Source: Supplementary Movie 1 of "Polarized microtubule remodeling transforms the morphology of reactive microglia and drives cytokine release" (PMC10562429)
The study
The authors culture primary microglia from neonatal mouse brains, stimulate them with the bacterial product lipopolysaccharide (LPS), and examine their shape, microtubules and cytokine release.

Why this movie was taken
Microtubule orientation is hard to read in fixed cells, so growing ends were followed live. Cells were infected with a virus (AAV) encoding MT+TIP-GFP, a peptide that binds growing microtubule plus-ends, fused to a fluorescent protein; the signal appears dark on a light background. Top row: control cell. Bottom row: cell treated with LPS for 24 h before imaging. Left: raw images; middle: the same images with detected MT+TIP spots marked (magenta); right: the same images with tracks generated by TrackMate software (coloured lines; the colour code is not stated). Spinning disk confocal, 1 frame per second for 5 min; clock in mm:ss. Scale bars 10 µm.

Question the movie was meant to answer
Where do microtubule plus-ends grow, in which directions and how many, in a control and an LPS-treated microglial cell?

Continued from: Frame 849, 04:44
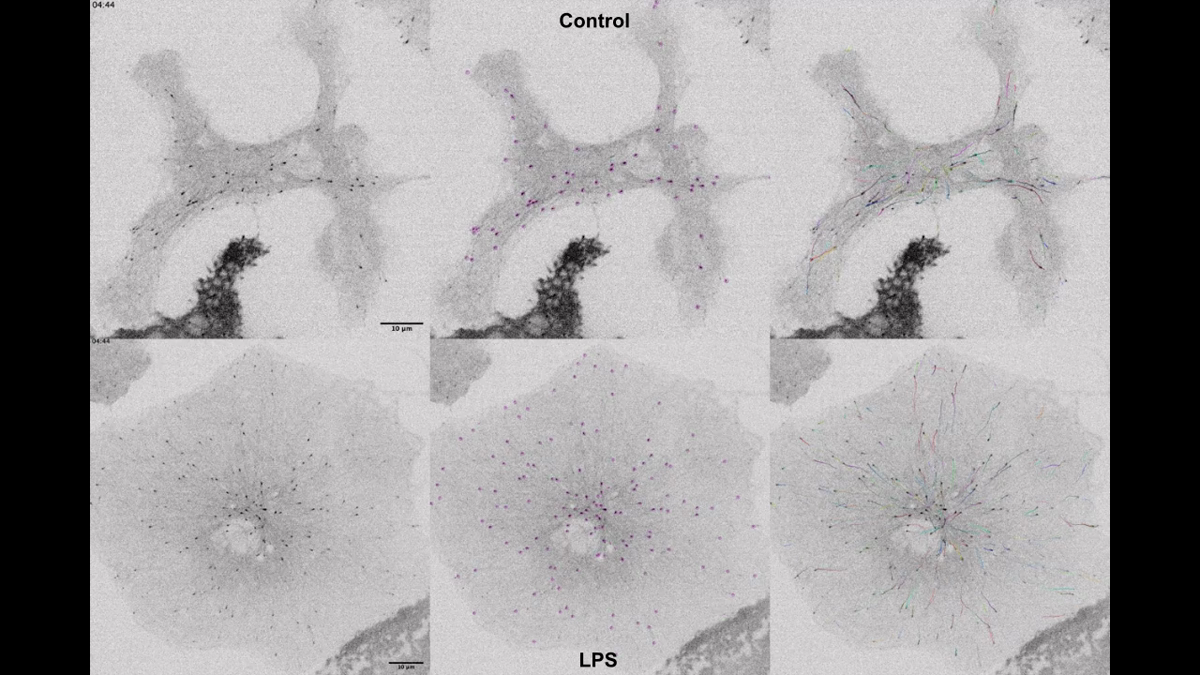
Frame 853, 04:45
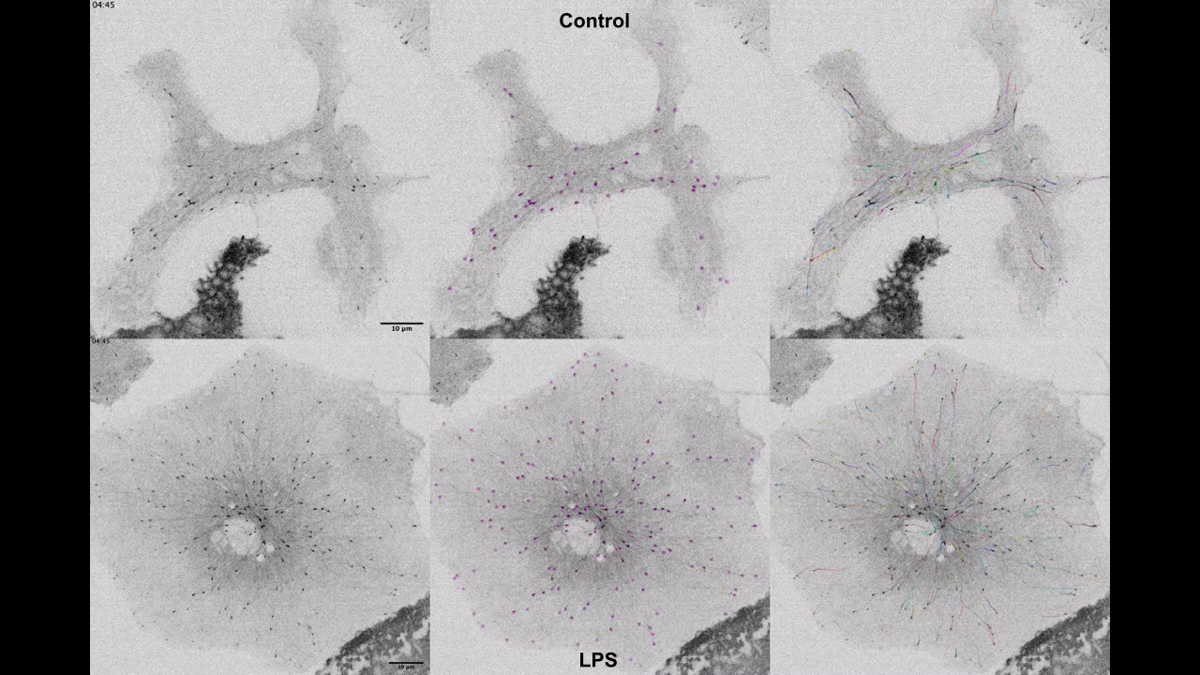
Microtubule growth advances by less than a micrometre in this second, so the fuller aster in the LPS-treated cell is not a burst of nucleation. Its comets become crisper and more numerous from centre to margin just as the pale compartments sharpen, so the focal plane almost certainly shifted. This supports attributing the fading at 04:44 to focus, with growth continuing out of view.

The sharper plane also reveals faint fibres radiating from the convergence zone between and behind the comets, probably microtubules weakly decorated by the probe along their length. They give the array a visible backbone and strengthen the case for an organizer against the nuclear edge. The largest pale body is still a single oval of about 14 by 10 µm, as expected for a nucleus, with a hazier compartment and two small round ones, probably vacuoles, beside it. Comets lie mostly around its rim, with only a few overlying it.

The control cell keeps its lengthwise streams and comet-poor lamella essentially unchanged.

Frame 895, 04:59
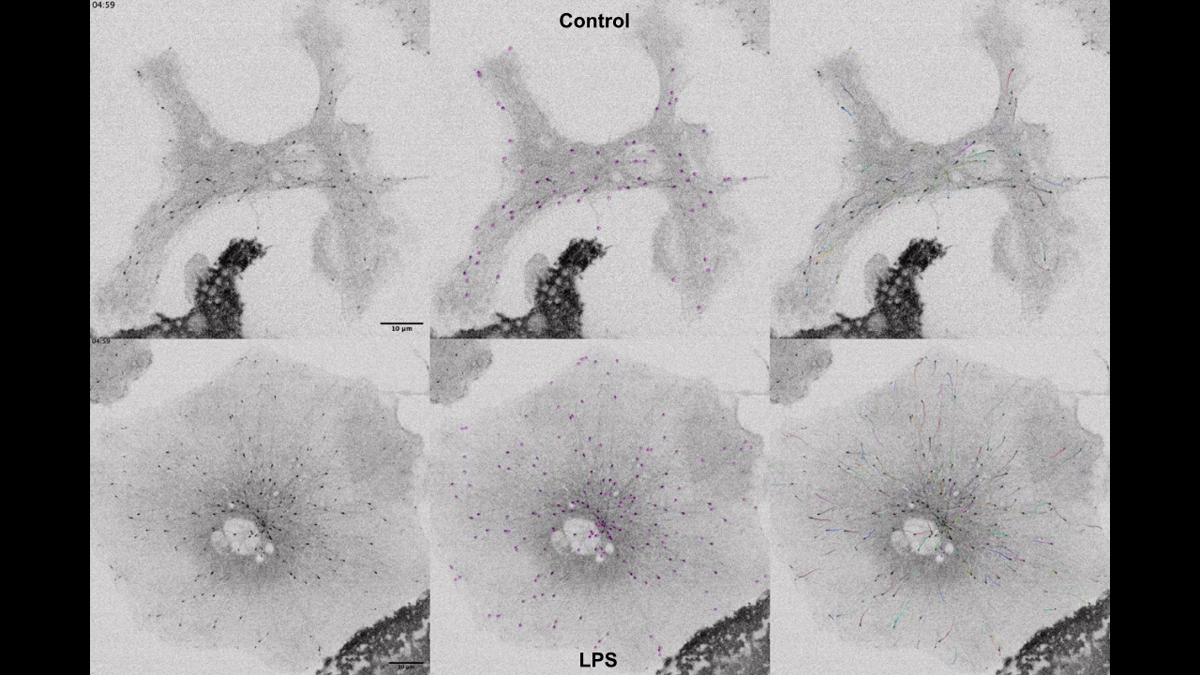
The LPS-treated cell ends the movie with its outward-growing aster intact. Comets bunch tightly at the main focus against the nucleus midway through, then spread again while others keep leaving it, and a weaker cluster persists further along the nuclear edge, so growth is still restarting there, though no centrosome is labelled. Near the upper outer margin, a faint wrinkled area becomes a distinct, denser patch and the scalloped edge beside it rounds off. This is probably folded membrane settling back onto the cell, again without moving the array.

The control cell keeps feeding its processes lengthwise, with a plus-end now at the bulbous process's tip and a few along the broad process, whose lamella gains a curved, folded rim. Its streams still part beside the pale oval.

The neighbour pushes out a smooth lobe again over the last several seconds, on the side facing the oblique process, so protrusion there is recurrent.

Over five minutes the two geometries stay distinct: streams led out of a perinuclear zone into processes, with a minority of plus-ends growing back, versus a broad radial fan with almost none doing so. One cell per condition cannot establish that LPS caused this.

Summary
MT+TIP-GFP marks only growing plus-ends, so comets reveal the layout of microtubule growth but miss paused, shrinking or stable microtubules. The LPS-treated cell is broad and flat and keeps a radial array for five minutes. Tracks fan outward by 00:38, individual growth events have been replaced by 01:16, and growth keeps restarting against the edge of a pale oval of nuclear size, most clearly at 02:56 and 04:59. From about 03:12 a second dense cluster stands about 7 µm from the first. Plus-ends advance at roughly 0.25–0.45 µm/s in both cells.

The branched control cell also sends most growth away from one zone, beside its own pale oval, where comets form a small star at 02:46 and 03:12. Its shape channels them into streams along the oblique, bulbous, upper, broad and lateral processes, probably along bundles. A minority grow back toward the body (00:27, 03:52). Both cells reshape comet-poor edges, probably through actin: the control's bay fringe spreads by 02:37 and retracts by 04:12, and the LPS-treated cell's upper margin folds from about 02:04 and spreads outward from 02:42. Focus shifts change apparent comet numbers, notably at 01:21, 03:13 and 04:45.

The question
The movie largely answers this. In the LPS-treated cell, plus-ends grow from the perinuclear region toward the margin on nearly all sides; about 96% of long tracks lead outward and 1% inward. In the control cell, about 87% lead away from the perinuclear zone and 6% toward it, so polarity is mostly tip-directed but mixed. The software marks about 65 comets at a time in the control and about 150 in the LPS-treated cell. That cell covers at least three times the area, so its comet density is not higher. Reviewed work describes mixed-polarity, Golgi-nucleated arrays in resting microglia and centrosomal radial ones after stimulation [PMC13137944]. The reversed plus-ends fit the first part, but the control's single perinuclear zone shows that its array is not simply scattered. Many tracks start far from either focus, by local nucleation, rescue or entry into focus. No organizer is labelled, and one cell per condition cannot show that LPS caused the difference.

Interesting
1. The LPS-treated cell ruffles its upper margin and advances it by roughly 8–10 µm (02:42–03:30) without moving its aster, and comets enter the new area afterward. Edge actin may lead and microtubules follow. I am confident of the spreading and moderately so of the order. Imaging LifeAct with the probe, then inhibiting Arp2/3 or adding low-dose nocodazole, would test it.

2. The control cell's streams part beside the pale oval throughout, yet some plus-ends run back along the same processes. A centrosome, the perinuclear Golgi or both may start the main streams, with local sites or turned microtubules supplying the rest. The divergence is clear; the organizer is uncertain. In the paper's nocodazole-washout movie one control cell also regrows around a compact spot beside a pale nucleus-like body. Labelled γ-tubulin, centrin and Golgi markers during such washouts would separate these.

3. The LPS-treated cell shows two dense comet clusters about 7 µm apart at the nuclear edge (03:12–04:59), with small vacuole-like compartments nearby. Split or extra centrosomes, or a centrosome plus a Golgi site, could explain the pair. The two clusters are clear, their identity is not. Centrin, γ-tubulin, Golgi and DNA labels in z-stacks would test this.

